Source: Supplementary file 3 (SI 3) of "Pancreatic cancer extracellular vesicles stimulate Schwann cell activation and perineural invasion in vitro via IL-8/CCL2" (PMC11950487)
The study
The authors collect extracellular vesicles (EVs) from serum-free medium conditioned for 24 h by human PANC-1 pancreatic cancer cells or by non-cancerous human HPNE pancreatic duct cells, and test in culture what these EVs do to Schwann-like cells and to cancer cell invasion into nerve-matrix gels.

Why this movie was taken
It is one of six raw recordings (SI 1-6) from nanoparticle tracking analysis on a NanoSight NS300, used to characterise the EV preparations. EVs were isolated by ultracentrifugation, 100-kDa filtration or the ExoQuick Ultra kit. The file does not say which cell source or isolation method this recording shows; six files would fit two sources times three methods, but that is a guess. There are no cells in view: a diluted EV suspension is pushed through the chamber by continuous syringe flow, in a single greyscale panel. No fluorescent label is described; bright spots are particles seen by the light they scatter, and rings are diffraction patterns. Each read lasted 30-60 s; no clock or scale bar is printed.

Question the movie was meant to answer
What are the size distribution and concentration of particles in this EV sample?

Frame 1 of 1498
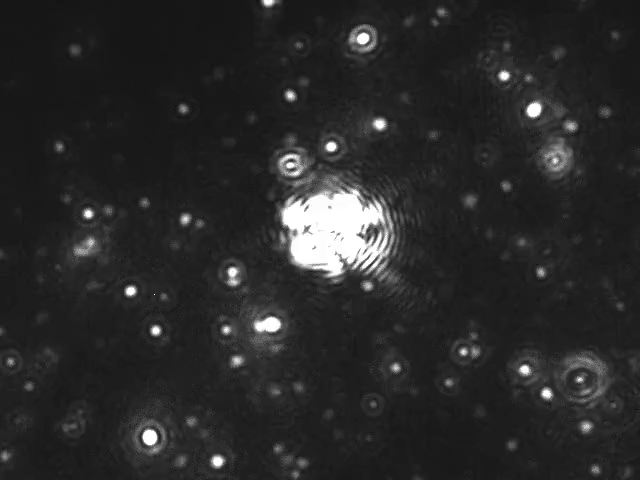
Cells shed these particles into their medium: cells in general release small vesicles either by fusing multivesicular endosomes with the plasma membrane (exosomes) or by budding the plasma membrane outward (ectosomes). Each vesicle is a lipid bilayer enclosing cytosolic protein and RNA, and such cargo is how pancreatic cancer cells could influence Schwann cells at a distance. Here the vesicles are isolated and passive. Water molecules jostle them while the syringe flow carries them along, and because smaller particles diffuse faster, their random steps, once drift is subtracted, will give hydrodynamic diameter; counts in the known illuminated volume give concentration.

At the start the suspension is well dispersed but heterogeneous. Dozens of separate particles range from barely visible to saturated, which suggests a spread of sizes, since scattering rises very steeply with diameter; depth also matters, as ringed particles lie out of focus. Some sit in touching pairs, either small clusters or particles overlapping in depth, which only shared movement could separate. One enormous, lobed scatterer with interference fringes is far too bright for a single small vesicle, and is probably an aggregate, debris or a bubble. Scattering alone cannot distinguish EVs from co-isolated lipoproteins or protein aggregates, and this still frame cannot yet show diffusion.

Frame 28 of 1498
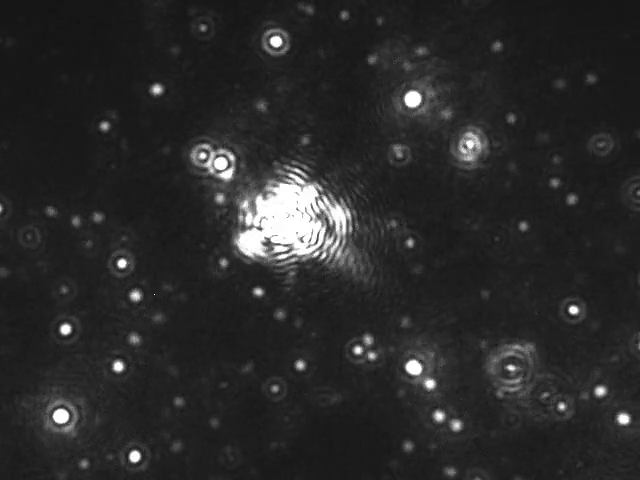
The flow is now carrying the vesicles past the camera while thermal collisions with water scatter each one off that shared course. Most particles move in the same direction by similar distances, yet neighbours change spacing and bearing, and that leftover wandering is the Brownian signal that reports size. One of the touching pairs, below the giant scatterer, comes apart within about ten frames, so those two were probably separate particles overlapping in projection. Two others beside the giant draw close, but closeness alone does not show binding. Several particles sharpen or fade as they move through the focal depth, so brightness is a poor guide to diameter.

The giant scatterer advances only about half as far as most vesicles, probably because it sits in slower fluid near a chamber wall or drags on it. Its bright lobes keep rearranging, which fits an irregular aggregate turning and makes a smooth bubble less likely.

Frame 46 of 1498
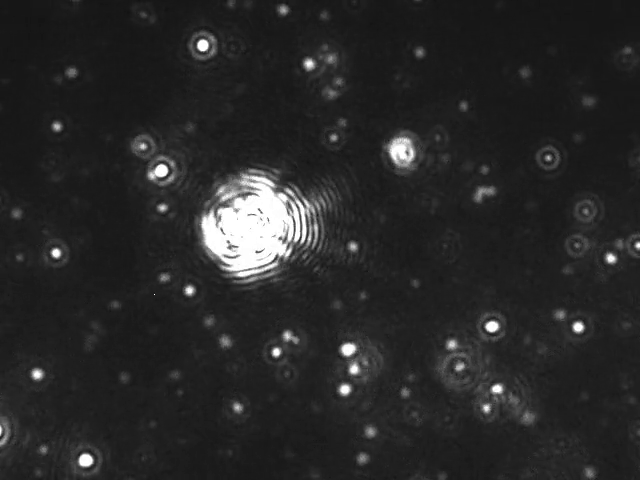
The flow keeps replacing the vesicles in view while diffusion reshuffles those still crossing, so each gives only a short track but many are sampled. One bright particle leaves at the downstream edge as others enter upstream, and the rest advance by unequal amounts, from uneven flow as well as diffusion. The two particles that had drawn close beside the giant now move apart, so they were not stably bound; small groups below it also rearrange too freely for rigid clusters.

One saturated particle above the giant fades to a faint spot while a dim neighbour brightens. Neither probably changed size; they are likely drifting through the focal depth and light sheet. Another ringed particle flickers between rings, bars and a solid spot, perhaps an irregular body tumbling.

The giant still lags and now looks rounder, which may be rotation or defocus. Its shifting internal speckle still favours an aggregate, but less decisively than I suggested.

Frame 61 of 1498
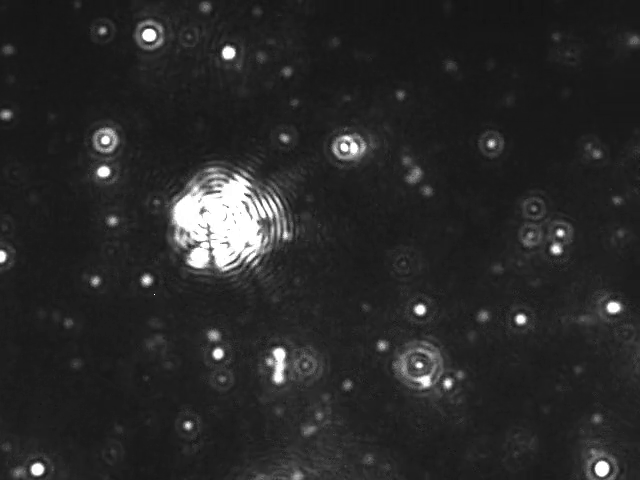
The vesicles are still being carried along the same course while thermal collisions shift each one independently. That independence is clearest in the pair beside the giant: one particle swings from trailing its neighbour to level with it, trails again, then draws level. Steady differences in flow would not make that reversal, so much of it is probably Brownian. The close trio below the giant also changes from a loose bend to a tight row; the particles share the flow, but changing spacing argues against a rigid cluster, although loose tethering cannot be excluded.

The giant still advances about half as far as most particles. Its outline becomes lobed again, and a dark cleft appears by the end, so a turning, irregular aggregate regains support over the rounder look I noted earlier. The flickering ringed particle dims sharply, recovers within a few frames and ends as two bright spots. It nearly keeps pace with its neighbours, so it is probably tumbling, perhaps as a small cluster, though defocus could contribute. New bright particles enter upstream, continuing the sampling.

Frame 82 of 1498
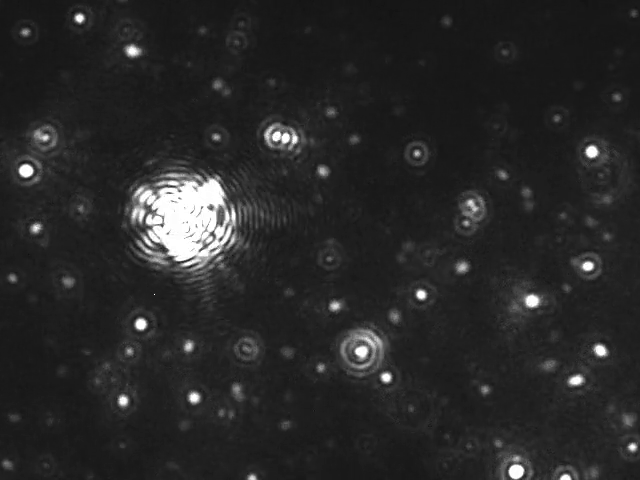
The suspension keeps sorting into independent particles as diffusion acts on vesicles sharing one flow. The close trio below the giant settles an earlier doubt: its members reshuffle, then one pulls away until a wide gap separates it from its neighbour. That makes the tethering I left open unlikely, at least for that pair. Upstream, a bright particle outruns a small group while two ringed companions converge until they overlap, but overlap in projection does not show binding. A bright spot at the edge of the largest ringed particle also shifts to its centre, so the brighter core there is probably a second particle lined up in depth.

The flickering particle goes from two spots to a single compact one, then to three in a row while travelling as a unit. This favours a tumbling cluster or irregular body, though defocus remains possible. The giant still lags, at roughly 60% of typical drift, with its speckle continually rearranging. Overlaps like these could briefly confuse tracking and blur the size estimate.

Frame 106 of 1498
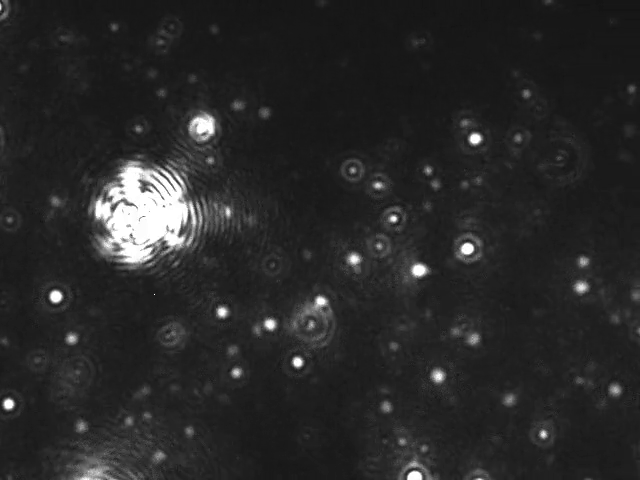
The shared flow and independent diffusion are now pulling apart particles that had only looked joined. The two ringed companions that overlapped at the last frame resolve into three separate particles, which spread into a loose arc, so at least those three were not bound together. The bright spot at the core of the largest ringed particle also slips ahead of it, leaving the rings with their own faint centre; that supports two particles lined up in depth. Another bright particle then reaches the same rings, showing how each overlap resolves while a new one forms.

The flickering particle behaves differently: it changes from a row to two spots to a bright crescent within a ring, but still travels as a unit. A tumbling cluster remains likely, with defocus probably adding the ring.

The giant keeps lagging at about half the typical drift. A second broad glow, which had already flashed at the edge of view before this interval, flares strongly, fades and partly returns, probably from another large scatterer mostly outside the field. Such rare bodies can mask nearby vesicles and bias the count.

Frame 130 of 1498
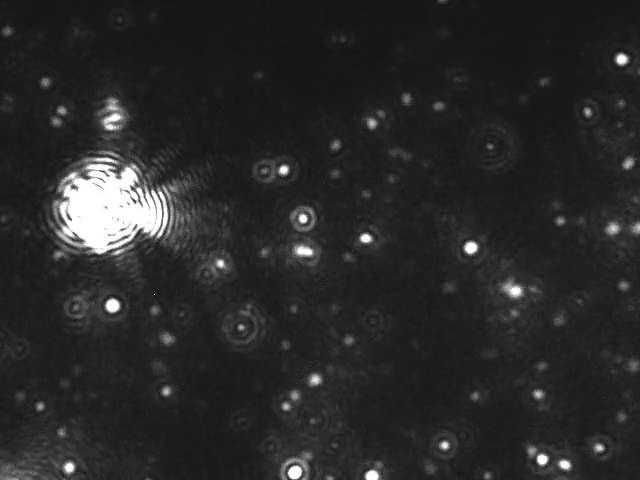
The flow is now visibly layered by depth, so vesicles at different heights overtake one another. The bright particle that had reached the largest rings moves on, and by the end it lies against a fainter ringed particle further downstream. The largest ringed particle and several other strongly defocused ones travel only about two-thirds as far as most sharper ones. They probably sit nearer a chamber wall, where viscous drag slows the fluid. Part of the spread I put down to diffusion may therefore be shear, which tracking must separate from Brownian steps.

Diffusion still shows in a ringed pair in mid-field: it closes, widens, then closes again while swinging from diagonal to level, a reversal steady shear would not produce. Another bright particle catches a slower ringed one and stays overlapped, without showing binding.

The giant holds its pace at about half of typical drift, so it has stayed in the same slow layer, and a small particle entering its fringes vanishes in the glare, direct support for masking. The flickering particle still travels as one unit, ending as stacked bars.

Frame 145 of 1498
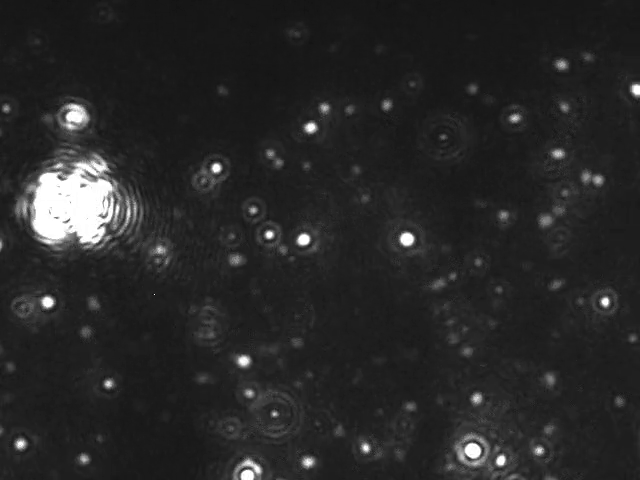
Diffusion has now undone the overlap I left open last time. The bright particle lying over a slower ringed one separates early in the interval, and the two end clearly apart, so they were not firmly bound. The mid-field ringed pair merges, reopens and swings back to a diagonal, another reversal that steady shear would not produce. Meanwhile the pair just upstream of the giant closes into overlap, starting a new ambiguity for tracking.

The giant still covers only about half the typical drift, and a faint particle passing its flank pulls ahead at nearly normal speed, so the two probably sit at different depths. The flickering particle advances only about 65% as far as most here, but from frame 106 to now it averages nearly nine-tenths of typical drift. A lag this brief is probably its own random wander plus its bright lobes shifting about its centre, not a move into slower fluid. Its shift from bars to a ring, a crescent and a ringed spot fits tumbling, with defocus adding the ring.

A hazy bright patch near mid-field breaks into faint speckles, more likely defocus or changing overlap than vesicles bursting.

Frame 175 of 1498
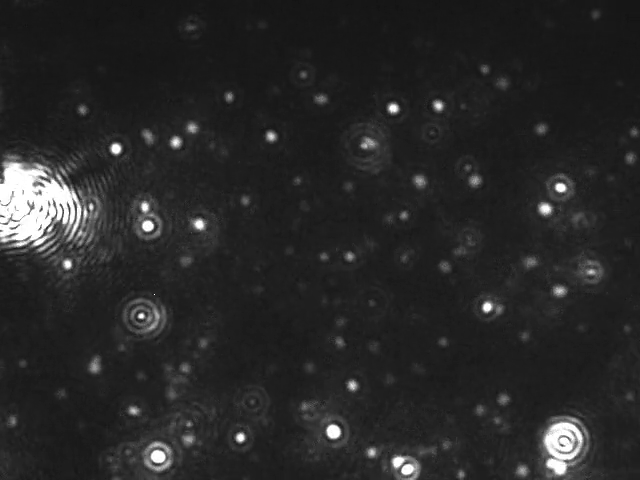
The flow is now carrying the giant scatterer out of view, its body cut by the downstream edge after again covering about half the typical drift. Its fringes still overlie nearby particles, so it continues to hinder tracking. The pair just upstream of it, overlapped last time, separates steadily into a bright particle and a ringed one now within those fringes, so they were not firmly bound. A patch beside the giant also resolves into a spot and a faint ring. The mid-field ringed pair merges, then reopens with its members abreast across the flow and keeps widening, more evidence of independent motion.

Another ringed particle upstream of the giant switches from rings to a striped row and back within about ten frames. That reversal fits tumbling or passing interference better than break-up. A newly entered large scatterer brightens abruptly into saturated rings while moving near normal speed, probably by changing orientation or focus, since this is too fast for plausible growth.

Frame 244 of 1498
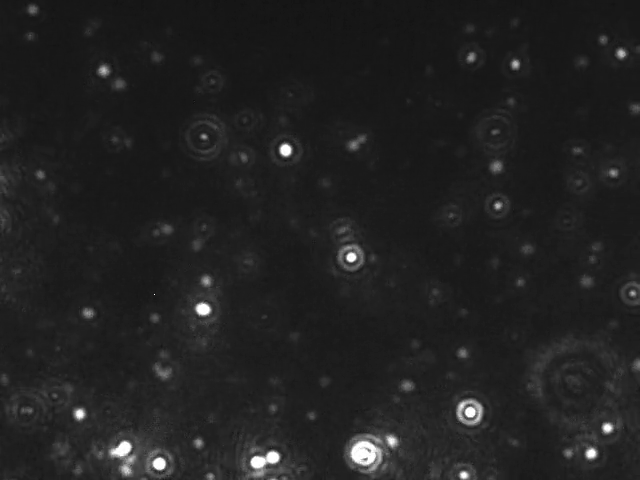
The flow has now almost cleared the giant scatterer from view, leaving a faint edge glow, so dim vesicles following through that region can be detected again. That should help both tracking and counting there, although the sample's heterogeneity keeps creating new masks: another saturated glare flares briefly at the upstream edge, and a very broad, faint halo appears upstream by the end. The halo is probably a large scatterer far out of focus.

The newly entered large scatterer now covers only about 70-75% of typical drift. Its two small companions outrun it and separate clearly, so they were not bound to it. It dims to speckled rings and later saturates again; such quick, reversible switching suggests an irregular body tumbling rather than dissolving or growing. Fixed bright patches in the beam are a weaker explanation, because different particles crossing the same place do not brighten together.

Near the exit, a slow ringed particle flares, dims and recovers before leaving, probably also by turning. Slow drift does not itself mean large size, since depth sets much of the speed.

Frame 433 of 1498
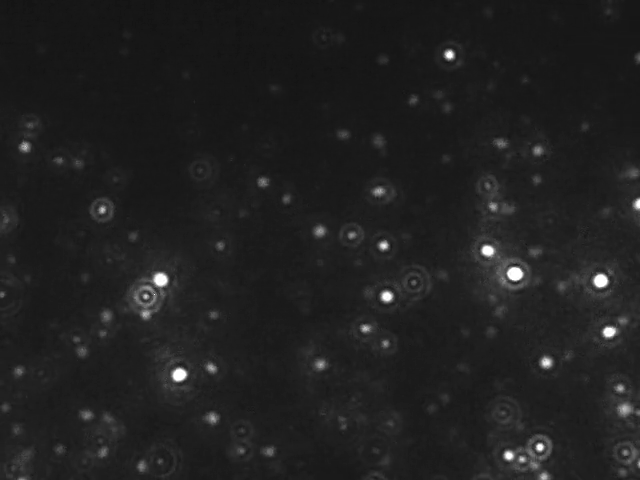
The flow has replaced nearly the whole sample, because most particles now cross the field in about 160 frames, fewer than this interval spans. What is in view is therefore a largely fresh draw from the same mixed suspension, again ranging from barely visible to saturated. The giant's last glow and the broad halo have both faded, so dim vesicles are less masked, although a bright scatterer still appears now and then.

Depth-layered flow is clearest in two overtakings. A bright particle passes a large ringed one and pulls well ahead, while the ringed one dims, probably by defocus. Later, another bright particle closes steadily on a slower ringed one, probably the same one, and now touches its outer rings. Such steady closing fits shear better than diffusion, and does not show binding.

The other large scatterer seems to dim to an ordinary ringed spot, then flare to saturation near the exit before disappearing. That again fits tumbling, though the wide gaps make its identity less certain.

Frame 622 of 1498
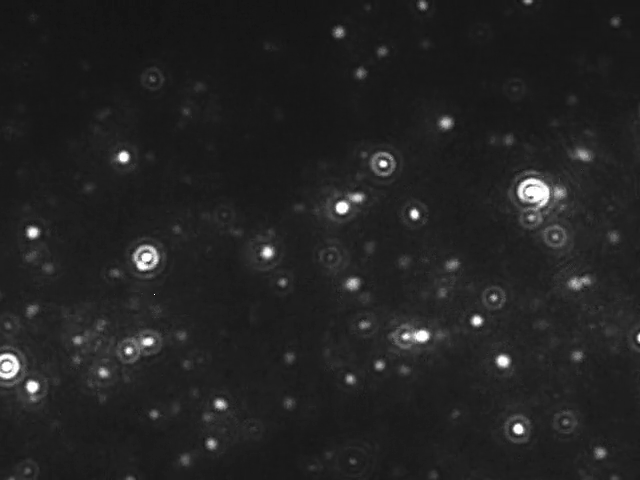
The flow has again renewed almost the whole sample, but slow layers keep some particles in view long enough for their depth to change. One ringed particle can probably be followed almost from entry to the downstream edge, and a second across much of the field, both at roughly three-quarters the drift of many sharp particles. Both begin as broad, dim rings and end compact and saturated. That is probably movement toward focus and into brighter light, by diffusion or a slightly tilted flow, rather than growth: a 100-nm vesicle can wander several micrometres in a few seconds.

Shear continues to create overlaps. In mid-field, a bright particle closes on a slower ringed one until they nearly touch, without showing binding. A close pair further downstream seems to widen and tilt, so firm attachment is unlikely.

A new saturated scatterer with broken rings, probably an aggregate or a very large particle, glares over its faint neighbours, so heterogeneity and masking persist.

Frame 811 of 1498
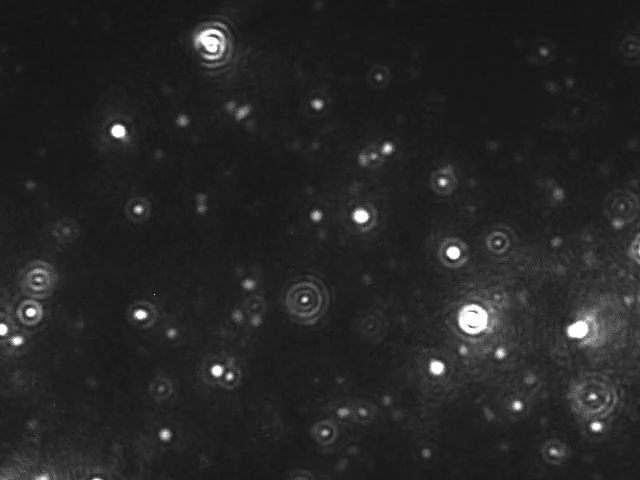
The flow carries several large scatterers through the renewed suspension, exposing how their depth sets their speed. The broken-ringed one crosses to the exit at roughly typical drift, its saturated core changing between a broken ring, paired lobes and a solid body, which fits an irregular aggregate turning. A second enters near the edge of the stream and moves at about four-fifths of that pace. A smaller ringed particle almost level with it at first pulls steadily ahead, as shear predicts, and becomes a compact saturated spot, probably by moving toward focus. The second scatterer itself dims to speckled rings and brightens again, so tumbling remains more likely than growth.

A close mid-field pair also widens, arguing against firm attachment.

By the end, two more saturated scatterers have entered upstream, and a fringed glow from one mostly outside the field moves along the edge. Masking is therefore heavier than earlier: dim vesicles nearby may be undercounted, and the glare itself may be miscounted as extra particles.

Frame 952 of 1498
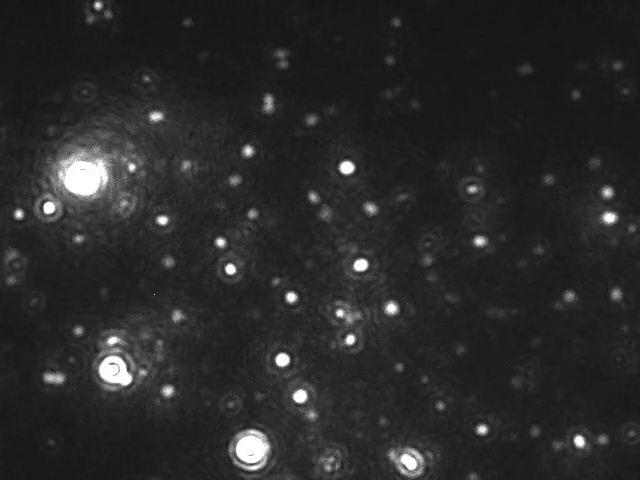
The layered flow brings several large scatterers together, and one crossing is especially clear. Near the lower edge of the stream, a bright particle starts behind a broad ringed one, passes it and pulls ahead. The ringed particle moves only about three-quarters as fast and brightens from dim circles to a saturated broken ring as it nears the exit, more likely from changing focus or orientation than growth.

The two scatterers that had newly entered upstream behave less simply. The trailing one closes until less than half of their starting gap remains, then fades within about ten frames from saturation to a faint ring before any overlap. Its later position is uncertain; a dim spot stays well behind the leader, while the leader itself flickers between rings and lobes to the exit. Sticking is therefore not shown, and the lobes fit one irregular aggregate turning.

Another saturated scatterer has a second ringed body beside it, which flares to saturation twice, dims between, then fades to haze while the first flares again near the exit. The two brighten out of step yet hold nearly the same offset for about 40 frames, so they are probably separate bodies in the same fluid layer, attached or not. Fringes at times spread across much of the field, so masking and false detections remain a concern, especially as two further saturated scatterers drift in along the lower edge.

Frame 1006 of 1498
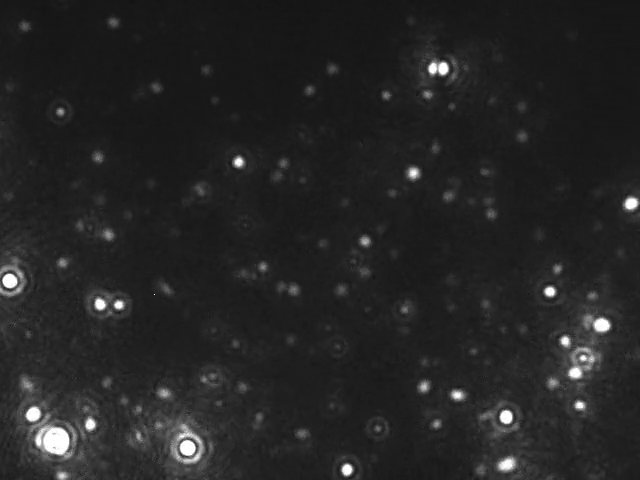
The flow again separates passive sharing of a stream from possible physical attachment. A bright doublet that entered at the upstream edge moves at typical drift with its two spots a fixed distance apart and roughly in line with the flow. It looks fused whenever it brightens into saturation and resolves into two spots again when it dims, so the merging is glare, not contact. It is the strongest candidate here for a stuck pair or one irregular aggregate; a single body producing two lobes by interference is also possible. In contrast, the mid-field ringed pair closes almost to overlap, reopens and tilts before levelling again, a reversal that fits Brownian motion and argues against rigid binding. Near the upstream edge, a spot trailing a saturated ringed scatterer slips ahead as that scatterer dims, so those two were probably just at different depths.

The two lower-edge scatterers lag, at about four-fifths and nine-tenths of typical drift. They and a ringed particle above them flare and dim repeatedly but not all in step, so each is probably tumbling; laser fluctuation would act on all at once, and growth would not reverse. The upper saturated scatterer has left, reducing masking there.

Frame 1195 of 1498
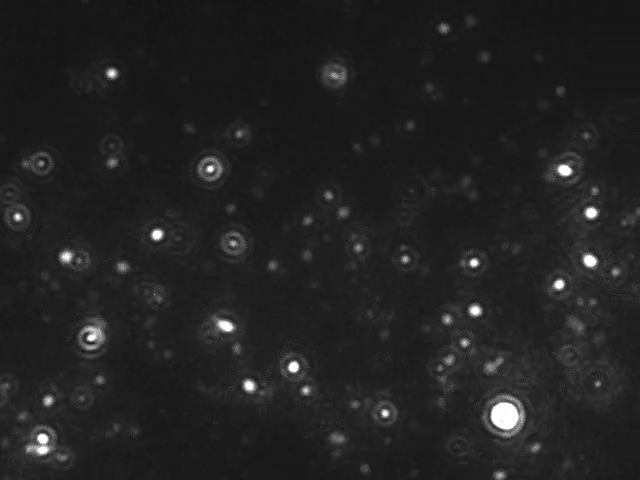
The flow renews nearly the whole sample again, while slower layers keep several large scatterers in view longest. The doublet gives the clearest result: its two spots keep the same small spacing and stay roughly in line with the flow for about 90 frames more, to the exit, still at typical drift. They seem to fuse into one elongated body while saturated, but two faint spots reappear when the doublet dims just before leaving, so nothing closed. Unbound neighbours here usually shift relative to each other by more than this spacing within about 45 frames, so two free particles overlapping by chance are unlikely. An attached pair or a single irregular body is favoured; the steady alignment could mean an object held along the flow, or interference lobes from one particle.

A concentrically ringed scatterer, at about 85% of that pace, dims, saturates and then becomes a broken ring. Another goes from modest rings to the brightest body in view within about 30 frames at similar speed. This is far too fast for growth; changing orientation or focus is likelier. A speckled patch also tightens into a compact ringed form as it drifts, probably by approaching focus.

Interference fringes briefly span the gap between two saturated scatterers, where dim vesicles could be missed. Slow, persistent bodies contribute longer tracks, so counting must avoid treating each frame's detections as new particles.

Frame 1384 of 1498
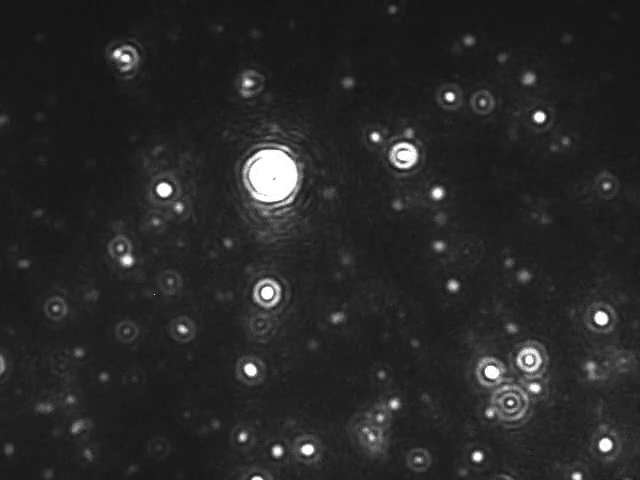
The flow carries a new, very large scatterer into and across the renewed suspension, probably an irregular aggregate, and vesicle-scale particles in faster layers pass it. It enters as a dim ring, floods to saturation within about a dozen frames, and then switches repeatedly between speckled rings and a saturated disc, often from one sample to the next. Switching this fast and this reversible fits tumbling, not break-up and regrowth, and the scatterer holds about 70% of typical drift through all of it.

One bright particle starts upstream of it, lies over it as it dims to speckled rings, then emerges and pulls well ahead. The giant moves at only about 60% of that particle's pace, so the two were not bound; the extra spot briefly seen within its rings was most likely this passerby. A ringed particle nearer the stream's upper edge also overtakes it, more slowly.

Near the upstream edge, a tight group of large ringed particles looks like a cluster, but its members advance unequally: the broad ringed one that led now lags its neighbours. That argues against a rigid aggregate. The giant's renewed fringes again mask dim vesicles, so local counts remain least reliable there.

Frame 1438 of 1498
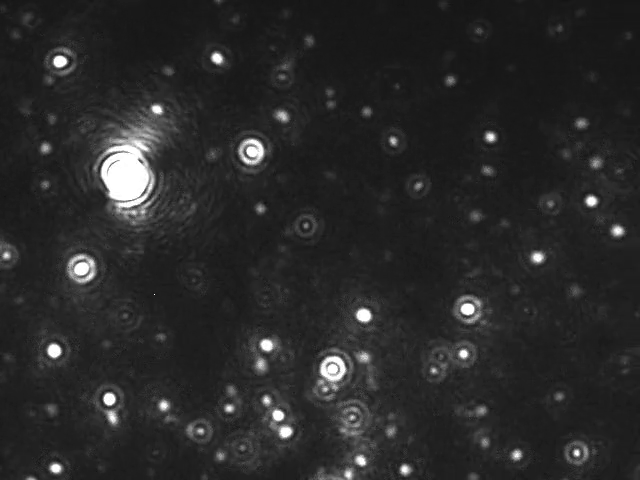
The layered flow now pulls apart the tight ringed group upstream, confirming that it was not one rigid aggregate. The bright member already in front runs on ahead, probably ending as a compact spot beside a dimmer neighbour. The broad ringed one covers only about three-quarters of typical drift and is overtaken by the third member. This steady spreading fits vesicle-scale particles carried at different depths more than diffusion.

The same shear acts beside the giant. A ringed particle that began level with it draws ahead and leaves its own faint ringed companion behind, so neither pairing was attachment. The giant keeps to about 70% of typical drift, while a bright ringed particle upstream nearly matches its pace, probably because both lie in similarly slow fluid, not because they are linked.

The giant dims to rings around two cores, then flares back to saturation with broad fringes. An irregular aggregate turning remains likely, though an overlapping neighbour could contribute. Its glare again hides dim vesicles nearby.

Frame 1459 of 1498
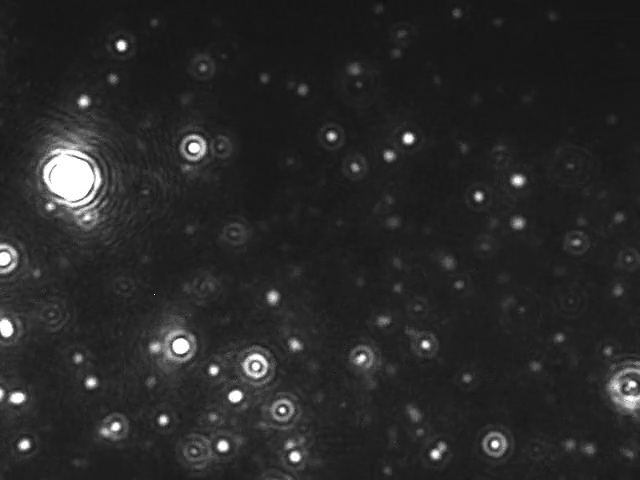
The flow is carrying the giant scatterer toward the exit, and brief dimmings reveal vesicle-scale particles it had been masking. Its saturated body breaks into lobes, brightens, shrinks to concentric rings, then a speckled patch, and flares back, each step within a few frames. That is too fast and reversible for break-up and regrowth, and fits an irregular aggregate turning. While it is dim, a ringed particle and a small spot beside its flank stand out. The ringed one steadily falls behind even the giant, which itself moves at roughly 70% of typical drift, so those two are not rigidly attached; the small spot stays close, so its status is open.

Further into the stream, a bright particle and its dimmer neighbour swing from side by side across the flow to one ahead of the other, merging on the way. Shear or diffusion could do this, but so could a rotating pair. A new large scatterer with broken rings is entering upstream, so masking will continue.

